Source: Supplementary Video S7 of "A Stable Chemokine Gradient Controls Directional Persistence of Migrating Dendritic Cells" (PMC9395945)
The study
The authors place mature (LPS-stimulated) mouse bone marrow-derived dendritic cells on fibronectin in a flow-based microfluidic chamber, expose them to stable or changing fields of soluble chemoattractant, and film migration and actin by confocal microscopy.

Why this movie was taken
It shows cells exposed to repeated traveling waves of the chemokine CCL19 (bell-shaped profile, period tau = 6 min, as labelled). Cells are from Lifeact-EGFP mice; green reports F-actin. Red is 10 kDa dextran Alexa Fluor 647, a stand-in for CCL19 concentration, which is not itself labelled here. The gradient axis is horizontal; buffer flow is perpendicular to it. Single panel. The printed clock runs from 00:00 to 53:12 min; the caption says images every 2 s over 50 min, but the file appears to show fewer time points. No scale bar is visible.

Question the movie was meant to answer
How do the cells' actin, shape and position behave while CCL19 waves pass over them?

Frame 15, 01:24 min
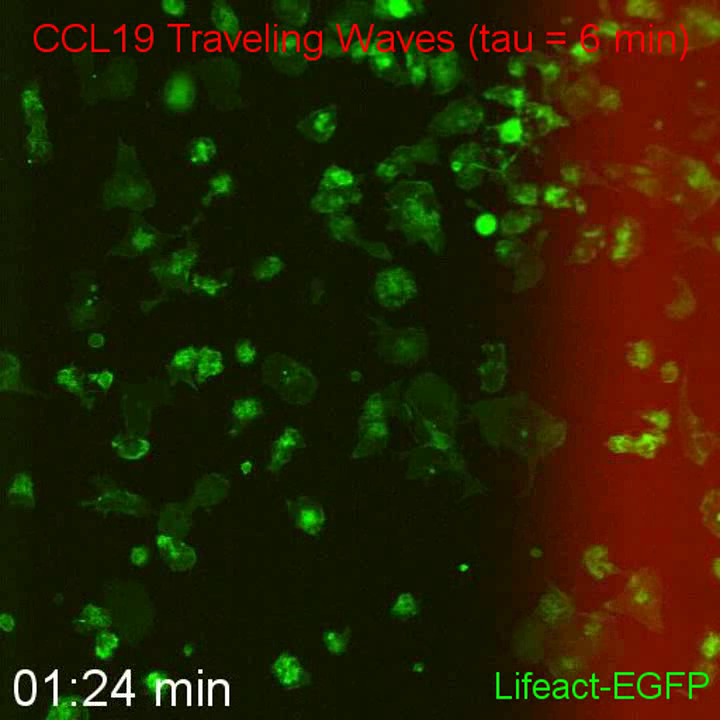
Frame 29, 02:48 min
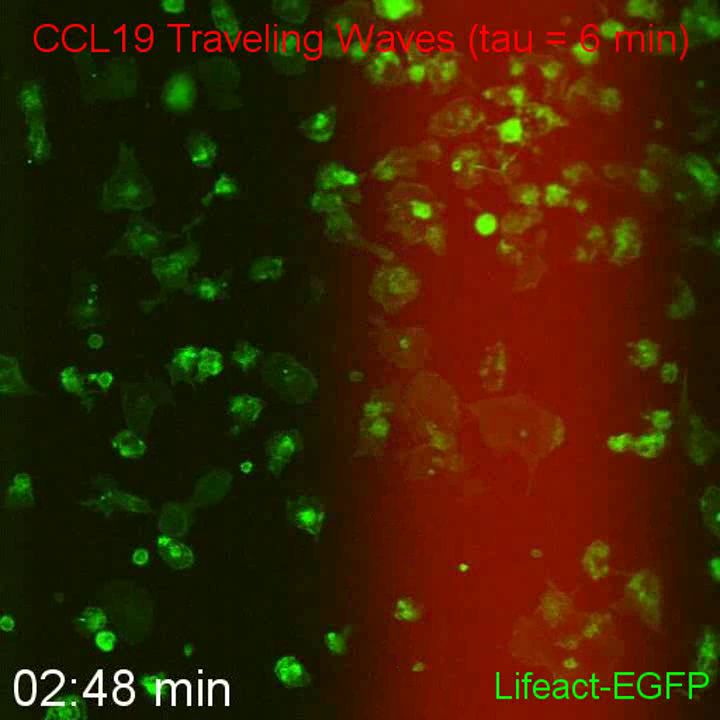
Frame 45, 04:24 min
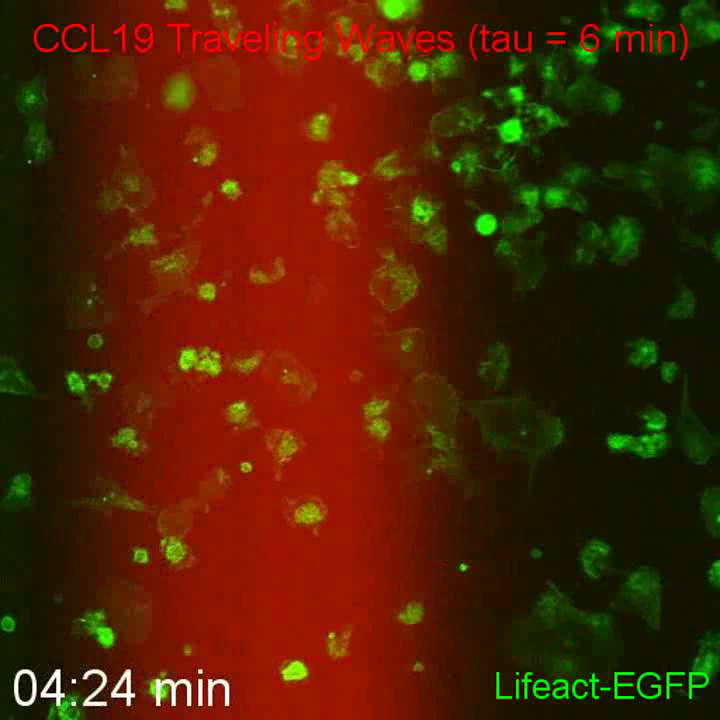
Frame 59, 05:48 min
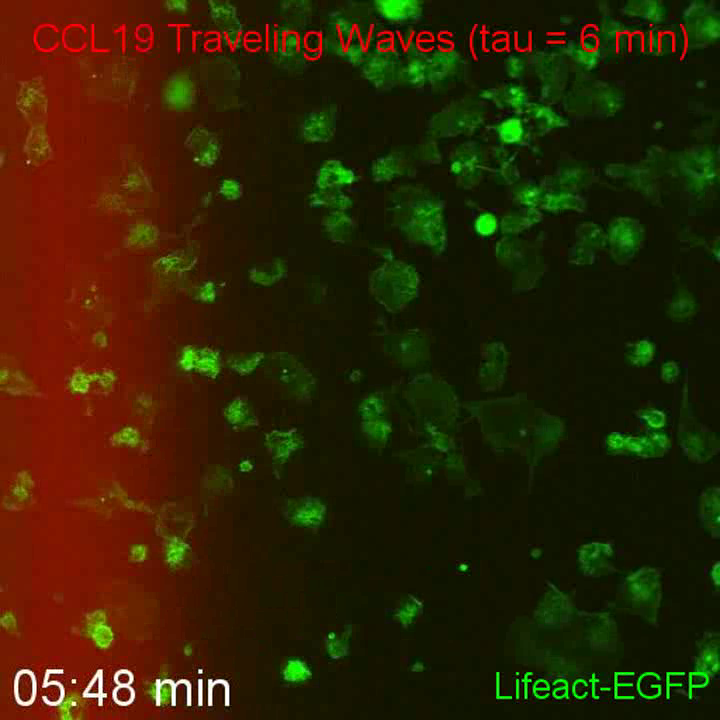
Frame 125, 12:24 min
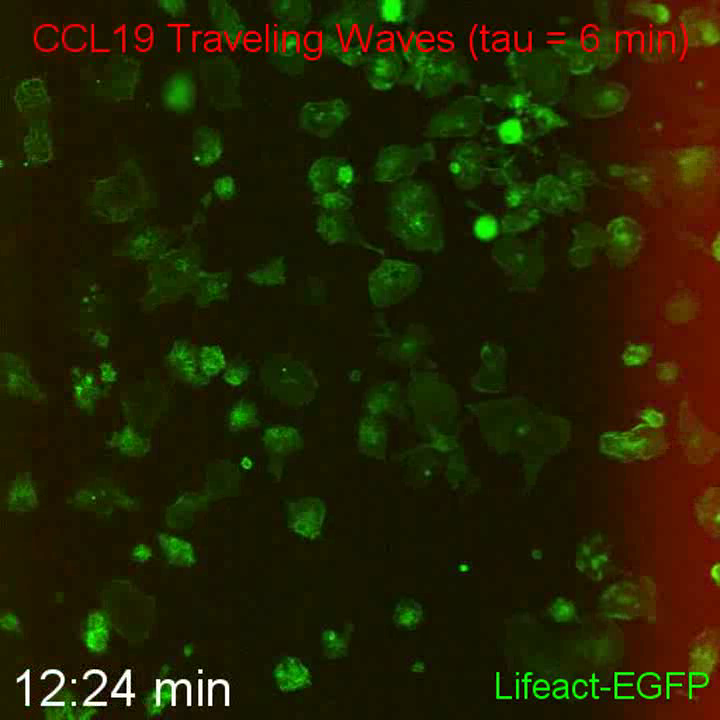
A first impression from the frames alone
Each CCL19 pulse triggers a reversible F-actin pool at the cell centre instead of a leading edge. Frames: cells gather central F-actin as dextran passes and lose it afterwards, pulse after pulse. Onset is in order from the source side to the far side, and decay trails the dextran. The rectangular cell has a faint rim while internal patches are present, and its rim returns afterwards (24:18 to 28:48, 36:24 to 41:24). Known: CCR7 drives Rac/Cdc42 and Arp2/3 actin, and a DOCK8-dependent central actin pool has been described in confined immune cells. Inference: on an open surface a short pulse may excite a central pool that competes with the edge for actin or Arp2/3, so the cell registers when chemokine arrives more strongly than where it comes from. A pool moving up from the dorsal surface into the focal plane could look the same.

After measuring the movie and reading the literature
Chemokine pulses light up actin mid-cell
When repeated pulses of the chemokine CCL19 sweep over unconfined dendritic cells, about two thirds of the flat ones (20 of 31) build extra actin in their middle around the time of the pulse and lose it again, while the edge of most of them changes little.

Missing tests first. There is no dextran-only pulse movie, no CCR7-null movie, no z-stack and no second pulse movie, so cause and mechanism are untested. A single CCL19 step in Video 4 gave a weak or null response in 31 regions, and in Video 3 the centre did not fall after removal.

What is seen is narrower than first reported. In flat dendritic cells the interior brightens around the time of each pulse and dims afterwards, with an outline that hardly moves. Using a fixed central zone with no choice of site, 20 of 31 flat regions rose by more than 5%, against 0 to 5 of 31 when the pulse times were shifted by 20 to 25 frames. The edge zone of the same cells did not change on average; it rose in 5 of 31. The held-out focus peaks about 30 s after local dextran and recurs within a quarter of a cell radius. Across all 79 regions, bright actin follows the pulse through space better than the clock, and the same dextran level gives different actin on the way up and down, which excludes simple bleed-through. The average response did not weaken with repetition.

Several measurements cut against the reader's wording, and mine. Only 4 of 31 flat regions responded at every measured pulse; 43 of 255 pulses went the other way. Centre-up with edge-down occurred in 8 of 31, so the centre does not generally replace the edge. Total Lifeact rises about 7%, which a fixed shared supply does not predict. Rim-before-centre order is no better than chance per cell. In compact cells, contraction and spreading confuse the signal. A held-out site search also finds brightening at wrong phases, though less of it.

Dorsal ruffles or a pool entering the focal plane remain the main rival. Centrosomal origin is not supported over 25 cells.

The paper describes peripheral actin in this movie, and its seven kymographs sit mostly on compact cells; I found no interior pool in what I read or viewed. The nearest paper opened describes a DOCK8-dependent central pool in dendritic cells under confinement; in T cells chemokine lowers centrosomal actin. What is left as new is an interior actin response timed by chemokine pulses in unconfined flat cells, in one movie: a new case of a known kind, if it is the same structure.

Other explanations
1. Dorsal ruffles or macropinocytic cups, or a dorsal pool entering the focal plane (~35%). For: total in-mask signal rises ~7%; irregular bright patches in cell 5. Against: compact recurring foci. Needs z-stacks.

2. Podosomes or other ventral adhesion actin (~15%). For: persistent dots in some cells. Against: the half-maximum window of the mean response is only ~1.6 min. Not resolved.

3. Rounding, contraction and spreading (~10% in flat cells; likely a large part of the signal in compact cells). For: area cycles by 9%; compact-cell edge zone falls, then rises. Against, flat cells: edge zone unchanged on average, 0.000 +/- 0.008.

4. Centrosomal actin (~10%). For: focus grows from a resting punctum in cells 15 and 61. Against: focus-to-punctum distance 0.93 radii, random 0.98, 25 cells; CXCL12 lowers centrosomal actin in T cells.

5. Inlet flow cycle (<5%). Against: locking to local dextran beats the clock. Shear was not measured.

6. Bleed-through or compression artefact (<2%). Against: flat background, hysteresis, dead cell.

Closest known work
Nearest opened: PMC12307229. Central F-actin pool in dendritic cells, dependent on DOCK8, involving Cdc42 and WASp, balanced with the leading edge. Same: cell type, Lifeact, location. Different: triggered by confinement in migrating cells. Left as new: unconfined flat cells, timing that follows chemokine pulses. Identity with that pool is untested.

PMC9395945 (source, opened): same movie; peripheral actin and lost polarity, not the interior pool.

PMC12457651 (opened): CXCL12 lowers centrosomal actin in T cells; opposite sign, different cell.

Seen only as search results: PMC4802043 (Arp2/3 at lymphocyte centrosomes); PMC3261183 (WASp and the first actin wave after global CSF-1 in macrophages); PMC4272253 (Dictyostelium in engineered waves).

A remembered lead that CCR7 ligands raise endocytosis in mature dendritic cells was not found.

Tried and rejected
Edge-first-then-centre sequence, claimed in my first version: withdrawn; 11/31 flat and 26/48 compact. 'Nine times in a row': withdrawn; 4/31 flat regions responded >5% at every measured pulse. Extension to compact cells: withdrawn. Bleed-through: rejected. Clock locking: weaker than dextran. Growth from resting puncta: not supported. Left-right rim polarity: opposite in flat and compact cells, not interpreted. Repeat in Videos 3 and 4: not seen; movement and track overlays confound. Phase slope in a check: set aside as biased by unwrapping.

